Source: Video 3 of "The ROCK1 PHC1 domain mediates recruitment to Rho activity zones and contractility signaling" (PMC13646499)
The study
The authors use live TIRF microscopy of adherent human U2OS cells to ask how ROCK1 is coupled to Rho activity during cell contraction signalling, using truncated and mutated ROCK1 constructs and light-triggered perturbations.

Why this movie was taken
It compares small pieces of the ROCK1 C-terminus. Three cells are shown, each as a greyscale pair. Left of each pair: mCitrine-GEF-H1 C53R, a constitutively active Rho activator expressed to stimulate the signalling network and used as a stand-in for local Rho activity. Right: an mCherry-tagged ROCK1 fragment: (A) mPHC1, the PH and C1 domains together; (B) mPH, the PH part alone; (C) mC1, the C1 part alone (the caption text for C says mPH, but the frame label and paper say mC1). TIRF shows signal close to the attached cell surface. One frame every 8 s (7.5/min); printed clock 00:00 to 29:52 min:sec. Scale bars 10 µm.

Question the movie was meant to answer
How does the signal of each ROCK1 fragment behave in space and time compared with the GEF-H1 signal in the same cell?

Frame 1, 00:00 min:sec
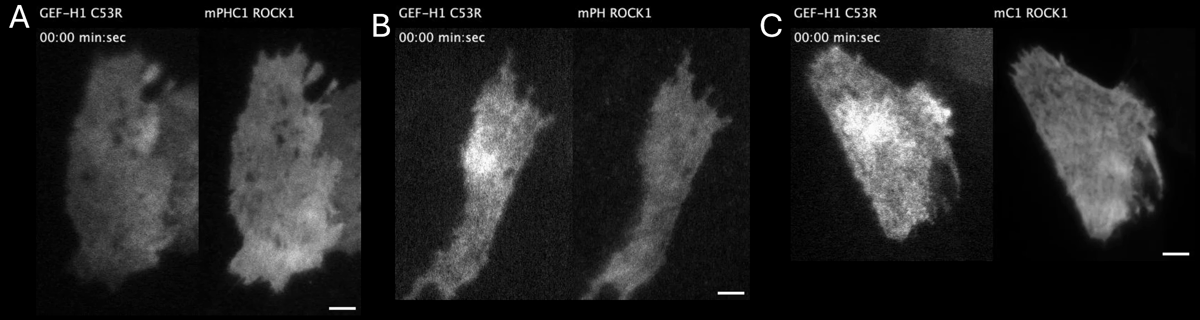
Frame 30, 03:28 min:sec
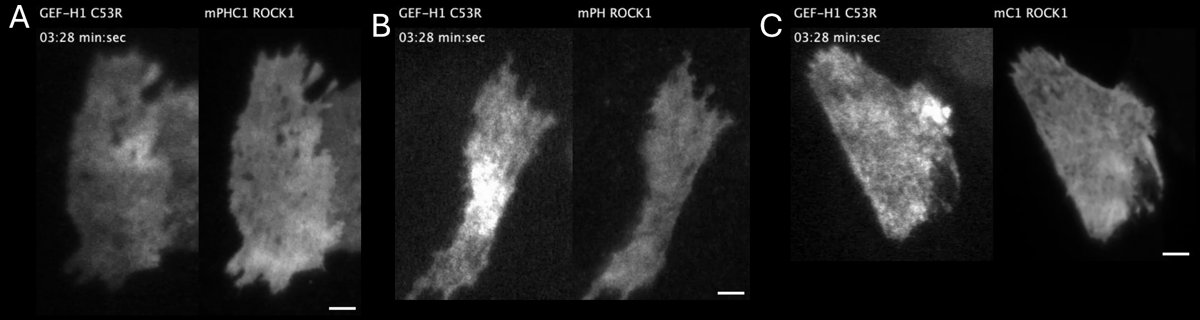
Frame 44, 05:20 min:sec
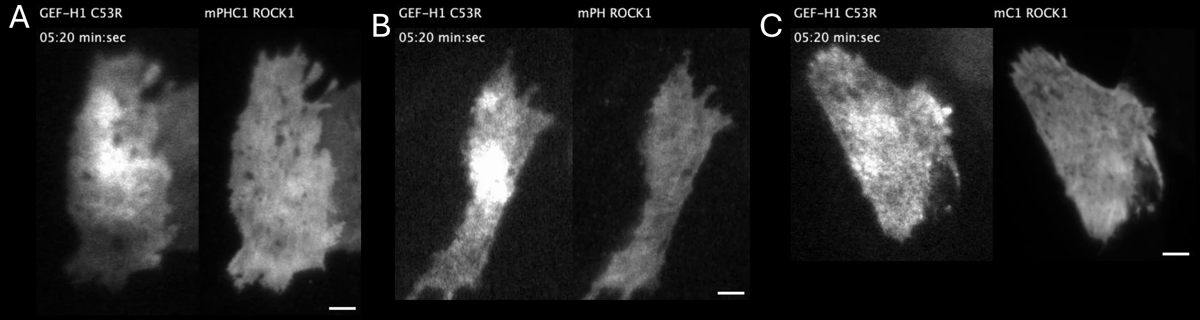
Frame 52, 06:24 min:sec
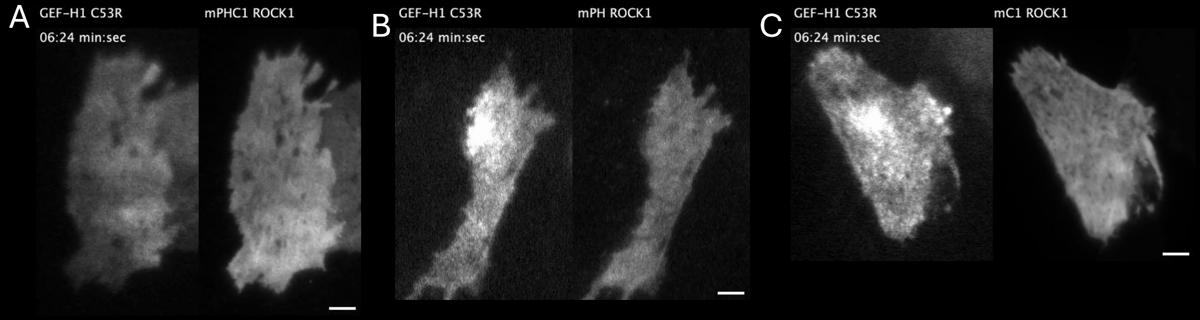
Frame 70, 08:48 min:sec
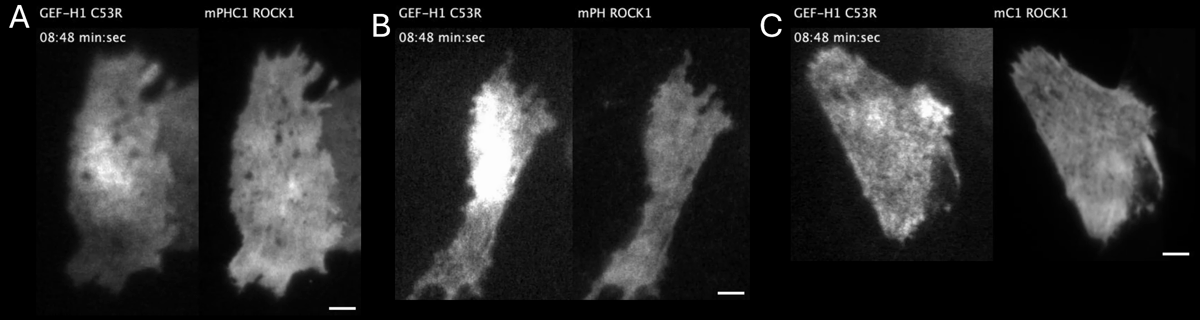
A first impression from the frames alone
Neither half of the tandem responds, even in stronger GEF-H1 bursts. Seen: mPH shows no visible pulse through about a dozen intense mid-body bursts, and mC1 does not gather at the centre or side patch. Earlier measurement gave only 2-3% local change. Inference: PH and C1 act together, either as one composite binding surface or by coincidence detection of two weak ligands. The C1 domain is inserted within the PH domain, so cutting them apart could also simply misfold or weaken each half.

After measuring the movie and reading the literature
Neither half of ROCK1's tail visibly follows pulses
In one cell each, the PH and C1 parts of the ROCK1 tail lose nearly all of the pulse-following seen with the whole module, leaving only faint 2-3% changes of uncertain origin; the paper already reports essentially this.

ROCK1 ends in a PH domain with a C1 domain inserted in it. The movie asks whether the whole module, or either part, follows pulses of the Rho activator GEF-H1. By eye, the whole module does and the parts do not, in one cell each. The first reader saw that correctly.

What cannot be tested comes first. The halves appear in one cell each, with no folding test and no shared cell, so the movie cannot say why they fail: a composite surface, two weak ligands and damaged halves all remain open.

Measured in small blocks, the whole module tracks GEF-H1 closely (r=0.94, amplitude ratio 0.40). Both halves show 2-3% changes, ratio about 0.07, above a time-shifted null; empty mCherry shows almost nothing (0.002). The strict wording 'neither responds' therefore fails, while 'neither is efficiently recruited' stands.

The small remainders are ambiguous. The PH part rises in 12 of 12 mid-body pulses, and a local slope of 6.0% remains after subtracting quiet regions. But two interface mutants of the intact module keep 4.0% and 4.2%, and ten PH-cell blocks without saturation give 0.1%. GEF-H1 is saturated on the display where the echo is seen. Bleed-through or a non-specific floor is therefore a serious rival to weak recruitment. The C1 signal is mostly one cell-wide trace: regions with strong and weak GEF-H1 pulses correlate at 0.94. A 3.2% local slope still exceeds its null, the centre residual peaks 16 s late, and a patch-minus-centre test is positive although only 3 of 7 patch events were. I infer a largely optical or contraction-linked change; focus was not measured.

On cause, the paper's evidence leans towards a PH contact stabilised by C1: AlphaFold3 confidence for the PH half falls from 0.75 to 0.25, and interface mutants of the intact module lose most recruitment (3 of 3 cells). Against this, direct RhoA binding was not shown and the purified module precipitated. The pull-down blots contain neither half.

The finding is in the source paper: C1 not detectable, PH very weak and not significant, both domains essential, with cooperation discussed. Its figure images could not be opened. What is left is a caution, from one cell, that the faint C1 fluctuation should not be read as local recruitment.

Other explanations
1. Halves misfolded or weakened by the cut: about 45% as a contributor (overlaps the best explanation). For: PH is rejoined by a synthetic linker, and even intact mPHC1 precipitates. Against: C1 insertion reportedly does not alter the PH structure (secondary citation). No test available.
2. True coincidence detection of two weak ligands: about 20%. For: the authors propose GTPase plus membrane charges. Against: mC1 residual is small and mostly cell-wide.
3. mPH echo is bleed-through of GEF or another non-specific floor: about 45%, raised after a check. For: lag 0; similar local slopes in mutB and mutC; unsaturated blocks give 0.1%. Against: empty mCherry gives -0.1% at similar noise, one cell with unknown laser and expression settings. Raw data needed to decide.
4. mC1 fluctuation is optical, focus or contraction-linked: about 65%. For: r=0.94 between active and quiet blocks. Against: 3.2% local slope remains above null, the centre residual peaks 16 s late, and the patch-minus-centre test is positive. The mCherry control shows little such cell-wide change (inter-block r=0.08). Focus itself was not measured.
5. Low expression hiding a normal response: under 5% (inference; both fragments are visible).

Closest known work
Nearest: PMC13646499 (source, opened): same finding and conclusion. Left as new: only the measurement that mC1's faint fluctuation is largely cell-wide, in 1 cell.
PMC13737125 (opened, passages): ROCK structure; says C1 insertion leaves PH unaltered and cites the PH-C1 recruitment; no split test in passages read.
PMC4686654 (opened, passages): ROCK2 molecular ruler; PH and C1 as joint membrane anchor with unknown ligands; notes an earlier PH mutant was likely misfolded.
PMC3258851 (PH-C1 tandem structure; could not be opened): content known only through citations.
PMC11481233 (abstract only): RAF1 RBD-CRD, a two-domain GTPase effector; analogy only.

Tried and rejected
Hidden mC1 recruitment from block correlation alone: narrowed, since most is cell-wide. mPH residual as specific proof of a PH contact: dropped, because mutB and mutC residuals are similar. 'The side patch ignores its own GEF pulses': withdrawn, because the patch-minus-centre test is positive. Delayed mutA tail: weak, doubtful -7 pixel registration. V7 panel B in a check was misaligned; redone in a check but unusable. mPH dose-response: not possible under saturation. Searches returned no other ROCK PH/C1 split test.

